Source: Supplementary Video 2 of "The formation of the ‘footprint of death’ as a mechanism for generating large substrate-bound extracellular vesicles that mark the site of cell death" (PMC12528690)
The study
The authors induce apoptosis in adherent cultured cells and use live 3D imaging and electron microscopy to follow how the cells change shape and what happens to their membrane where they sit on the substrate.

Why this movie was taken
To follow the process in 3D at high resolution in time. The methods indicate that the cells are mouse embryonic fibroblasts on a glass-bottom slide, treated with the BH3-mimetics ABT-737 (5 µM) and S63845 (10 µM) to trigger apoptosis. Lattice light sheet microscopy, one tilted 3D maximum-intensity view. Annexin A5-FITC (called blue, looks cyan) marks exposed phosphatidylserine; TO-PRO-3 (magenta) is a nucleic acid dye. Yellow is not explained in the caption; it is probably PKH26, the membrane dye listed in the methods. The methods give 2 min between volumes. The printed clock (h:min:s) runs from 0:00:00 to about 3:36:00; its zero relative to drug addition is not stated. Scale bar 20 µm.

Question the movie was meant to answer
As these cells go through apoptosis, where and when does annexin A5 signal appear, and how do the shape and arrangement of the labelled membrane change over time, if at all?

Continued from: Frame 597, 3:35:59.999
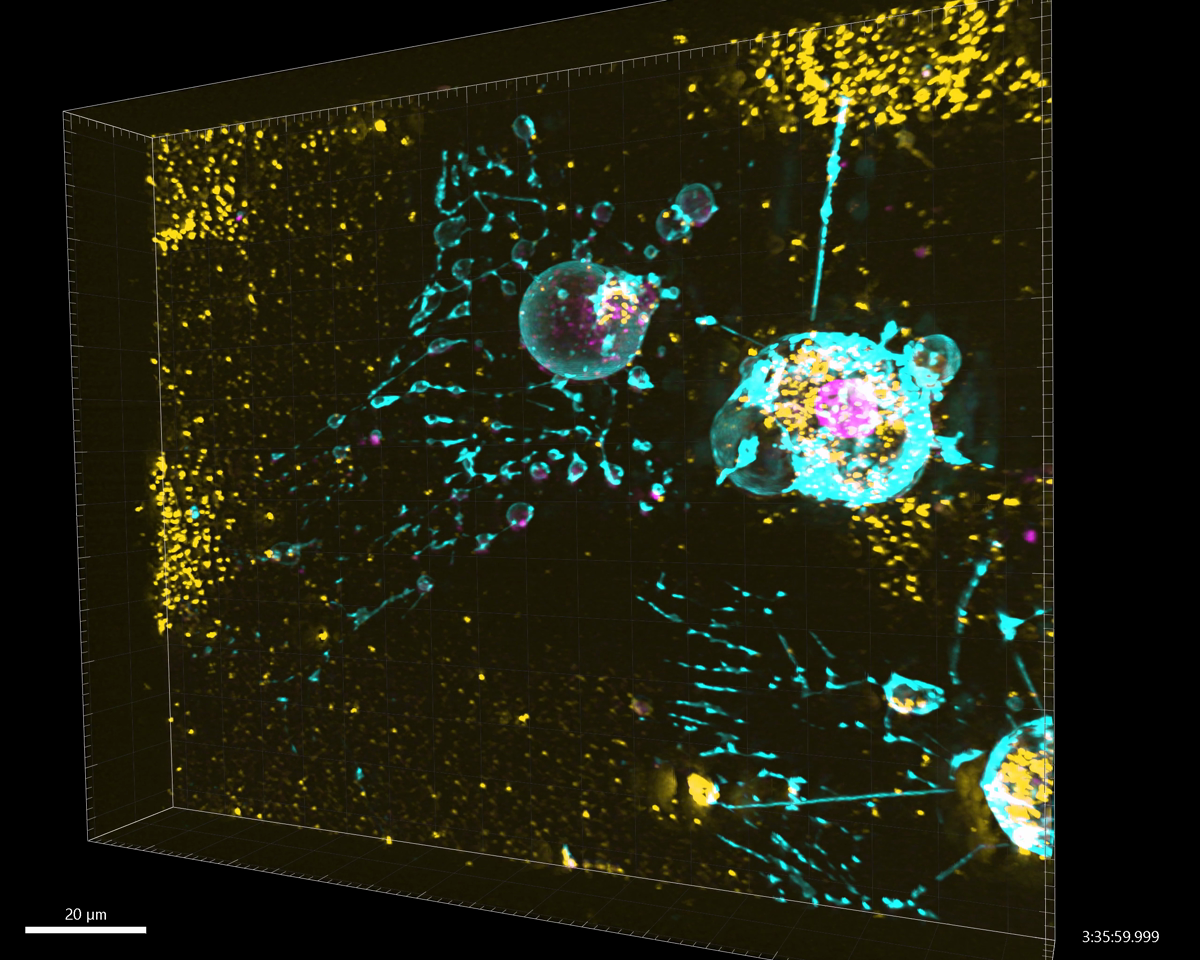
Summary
BH3-mimetics should free BAX and BAK to trigger caspases, which in other systems drive actomyosin contraction and phosphatidylserine scrambling; this movie shows only the consequences. The central fibroblast's puncta collapse inward at 0:19-0:21 and its body rounds by 0:53, leaving thin strands on the glass. Annexin A5 labels these strands from about 0:48, then strengthens on the body at 1:02-1:19. By 1:46 strands bead and swell into vesicles, one snapped fibre has curled into a single vesicle, and a left-behind fragment balloons from about 1:22. The lower cell repeats the order: it retracts at 1:24-1:26, and its footprint gains annexin A5 at about 2:08-2:22. From about 2:50 the central cell grows a clear blister while TO-PRO-3 sharpens over its probable nucleus, suggesting failing volume control and rising permeability. Older strands fragment further at 3:28-3:34, largely in place. After 3:34 no new volume appears; that one is only relabelled and rotated: the bodies stand tall, the central one cut off by the top of the imaged volume, most footprint membrane lies near the glass, and the upper neighbour remains spread and largely annexin-free.

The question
Partly to clearly answered. Annexin A5 appears after contraction, first detectably on membrane left on the substrate (about 0:48) and then strongly on the rounded body (1:02-1:19). The lower cell confirms the lag after retraction (1:24-1:26 to 2:08-2:22), but its body is out of view or cut by the volume edge, so its footprint-versus-body order is uncertain. Flat cells become rounded bodies plus a footprint of strands, which become beaded strands, vesicles and fragments, mostly in place. The held annexin-only and rotated views show this arrangement best. A neighbour that compacted early loosened again without annexin, so compaction alone does not mark death. The movie does not prove that scrambling begins in the footprint, establish mechanism, or show what the vesicles do later; few cells are followed.

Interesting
1. The ballooned fragment has no visible nucleus, yet swells, keeps its puncta toward the glass and loses diffuse TO-PRO-3. Abandoned cytoplasm may lose osmotic control independently of the body. Swelling is clear; the cause is a guess. Test with volume and permeability dyes, changed osmolarity and pannexin inhibition.

2. The lower footprint shows annexin A5 about 45-55 minutes after an abrupt retraction, against nearly half an hour in the central cell. Scrambling may be timed separately from contraction. The lag is fairly sure, from two cells. Test with caspase and ROCK1 reporters, and with Xkr8 loss or ROCK inhibition.

3. Strands become vesicles in different ways: lemon-shaped swellings lie in threaded rows, one snapped fibre curls into a ball, and one long strand stays straight. The outcome may depend on tension, residual actin or adhesion. The shapes are clear, the mechanism only probable. Test by imaging actin and paxillin, with laser cutting and electron microscopy of the necks.

